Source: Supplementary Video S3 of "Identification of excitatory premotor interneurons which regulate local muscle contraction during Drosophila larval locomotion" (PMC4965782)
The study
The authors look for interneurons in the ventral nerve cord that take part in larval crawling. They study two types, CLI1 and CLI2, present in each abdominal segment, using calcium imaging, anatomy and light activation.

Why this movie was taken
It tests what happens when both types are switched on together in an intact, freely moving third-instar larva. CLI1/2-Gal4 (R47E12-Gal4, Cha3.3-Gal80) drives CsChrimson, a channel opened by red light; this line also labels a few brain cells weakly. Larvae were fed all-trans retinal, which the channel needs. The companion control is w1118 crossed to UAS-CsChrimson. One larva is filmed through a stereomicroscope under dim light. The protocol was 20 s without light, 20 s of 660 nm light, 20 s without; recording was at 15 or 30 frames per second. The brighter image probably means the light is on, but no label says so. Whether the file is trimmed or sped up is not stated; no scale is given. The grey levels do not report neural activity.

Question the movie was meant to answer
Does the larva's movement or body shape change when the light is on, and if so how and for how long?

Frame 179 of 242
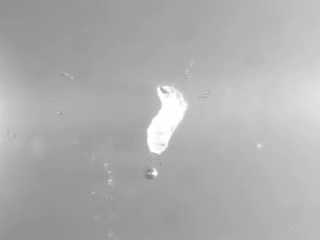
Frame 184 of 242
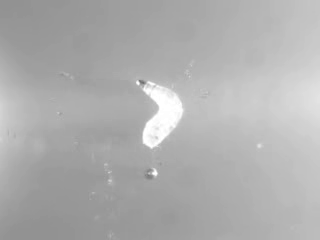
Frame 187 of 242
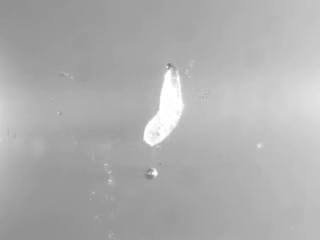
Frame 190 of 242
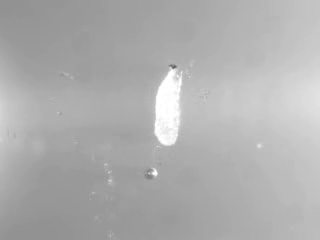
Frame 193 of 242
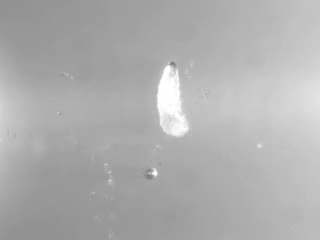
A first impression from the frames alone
After each bend reversal, the bend appears to pass from head to tail while the outer shoulder stays nearly fixed on the substrate. The notes describe these bends one at a time, but in order they look like a travelling pattern. In the first bout the apex is just behind the head at 179, near mid-body at 180-184 and behind mid-body at 187. The body is straight at 190. In the second bout the apex is anterior at 211-214, about mid-body at 216, behind the middle at 221-228 and in the rear quarter at 242. Judged against the fixed droplet, the convex shoulder hardly moves at 180-187 and 214-221, so the front unfolds ahead of a pivot. One reading (inference) is a one-sided contraction handed from segment to segment toward the tail, opposite to the forward crawling wave, while shared drive keeps the trunk short. The simpler reading is a gripped mid-body with the front lengthening, which moves the apex tailward as a fraction of length without recruiting new segments.

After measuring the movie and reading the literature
Bend shifts tailward mainly because the front lengthens
In one fly larva with two nerve-cord cell types switched on, the body twice bent left and the bend shifted toward the tail around a nearly still spot, at first only because the front end stretched out, much as ordinary larvae are known to come round a turn.

What could not be tested comes first. No movie opened contains a strong turn by a control larva, body landmarks are lost after frame 228, and there is no muscle signal. So neither the cause of these bends nor the late part of the second one is settled.

What is seen is clear. In this one larva, shortened after the light comes on, both leftward bends (2 of 2 bouts) shift toward the tail in body coordinates. The curvature centre goes from 0.29 to 0.53 of body length in bout 1 and from 0.31 to 0.67 in bout 2 (similar). The outer shoulder drifts a few pixels in bout 1 and stays within 1-2 px from 209 to 227 in bout 2, then creeps tailward. In bout 1 the bend fades at mid-body and never reaches the tail.

Does the bend move onto new body parts? Two dark rear spots allow a direct test. Early in both bouts it does not. From 179 to 182, and from 214 to 219, the bend shifts by 0.13-0.14 body lengths, yet its distance to the spots does not fall; the front arm grows from 23 to 40 px and from 22 to 44 px. The apparent travel there is the head uncurling and stretching. Later (182-185, 219-227) the bend does come 6-11 px nearer the spots. The rear shortens at the same time, which explains part of this but not all. That measurement counts against a purely passive account, as does the rear-quarter bend after 228.

The pattern is not a dependable result of activation: 0 of 2 other activated larvae clearly show it. The CLI1 larva holds its bend at mid-body; the CLI2 larva shows a weak slow shift in a saturated image. A mild bend shifts tailward before light in the CLI1 movie, but stage motion cannot be excluded.

The source paper reports contraction, arrest and tail lifting, with contraction weakening over time, and neither describes nor plots bend position. The nearest known work is Lahiri 2011 (PMC3156121): in ordinary turns the bend starts in T3-A3 and moves tailward as segments are pulled round the original pivot by peristaltic waves. What remains new is one instance during CLI activation, without resolved waves.

I judge the observation real and the simpler of the two offered readings, a stationary mid-body with a lengthening front, well supported for the early part of each bout (about 0.85) and more weakly for the whole (about 0.65). Grip is inferred. A tailward hand-over of contraction late in bout 2 stays open. Interest is low.

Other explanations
1. One-sided contraction handed tailward, segment to segment: about 0.05 for the early part, about 0.2 for the late part. For: centre approaches the rear spots by 6-11 px late in each bout; rear-quarter bend after 228. Against: no approach in 179-182 or 214-219; no muscle signal. Not excluded after 219, least of all after 228.
2. CLI drive itself makes the moving bend: about 0.05. Against: S4 bend fixed at 0.43-0.53 over frames 142-242; S5 only 0.41 to 0.56, weak and saturated; a mild bend shifts 0.34 to 0.57 before light in S4, though with no fixed landmark there. Cause cannot be tested with one larva and no turning control.
3. Rolling or twisting: about 0.05 as the main cause. For: the rear outline and markings change at 190-209, and falling A-B spacing could be foreshortening. Against: S-shape at 176-179, which a rigid roll of a C would not give.
4. Artefact: below 0.05. Droplet and debris are still. Length fractions are unreliable while the head is curled (211-216), which inflates the jump at 216-217; the landmark distances do not depend on the head.

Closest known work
Nearest: PMC3156121 (Lahiri 2011, opened). Same: bending starts in T3-A3, 'gradually propagates posteriorly', and after large sweeps posterior segments are pulled 'around the original pivot point'. Differs: undriven larvae, segment-resolved muscle fluorescence, 3-6 peristaltic waves. Left as new: only that the same kinematics occur in one CLI-activated, shortened larva, with no waves resolved.
PMC6636753 (passages opened): model in which turning needs no neural drive of bending; no moving-pivot result in the passages read.
PMC4965782 (source, opened): contraction only.
PMC6994239 (passages opened): premotor connectome, not bend motion.
PMC5869015, PMC13615696 (search abstracts only): escape bending and rolling, a different movement.

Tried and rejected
Darkest-spot head tracking failed; seeded heads used. These still missed the translucent head at 224-225 and elsewhere, giving a front arm that did not grow over 217-227 (38-41 px), against my reading; with hand-read mouth tips it grows 39 to 51 px. Raw apex jumps when the body is straight; area behind the apex was too noisy and is replaced by area behind a fixed pivot. S3 dark tailward stripe rejected as the droplet merging with the outline. S2 frames 88-112 rejected as a control turn: 11-20 deg, head only. S4 pre-light episode: stage motion cannot be excluded.

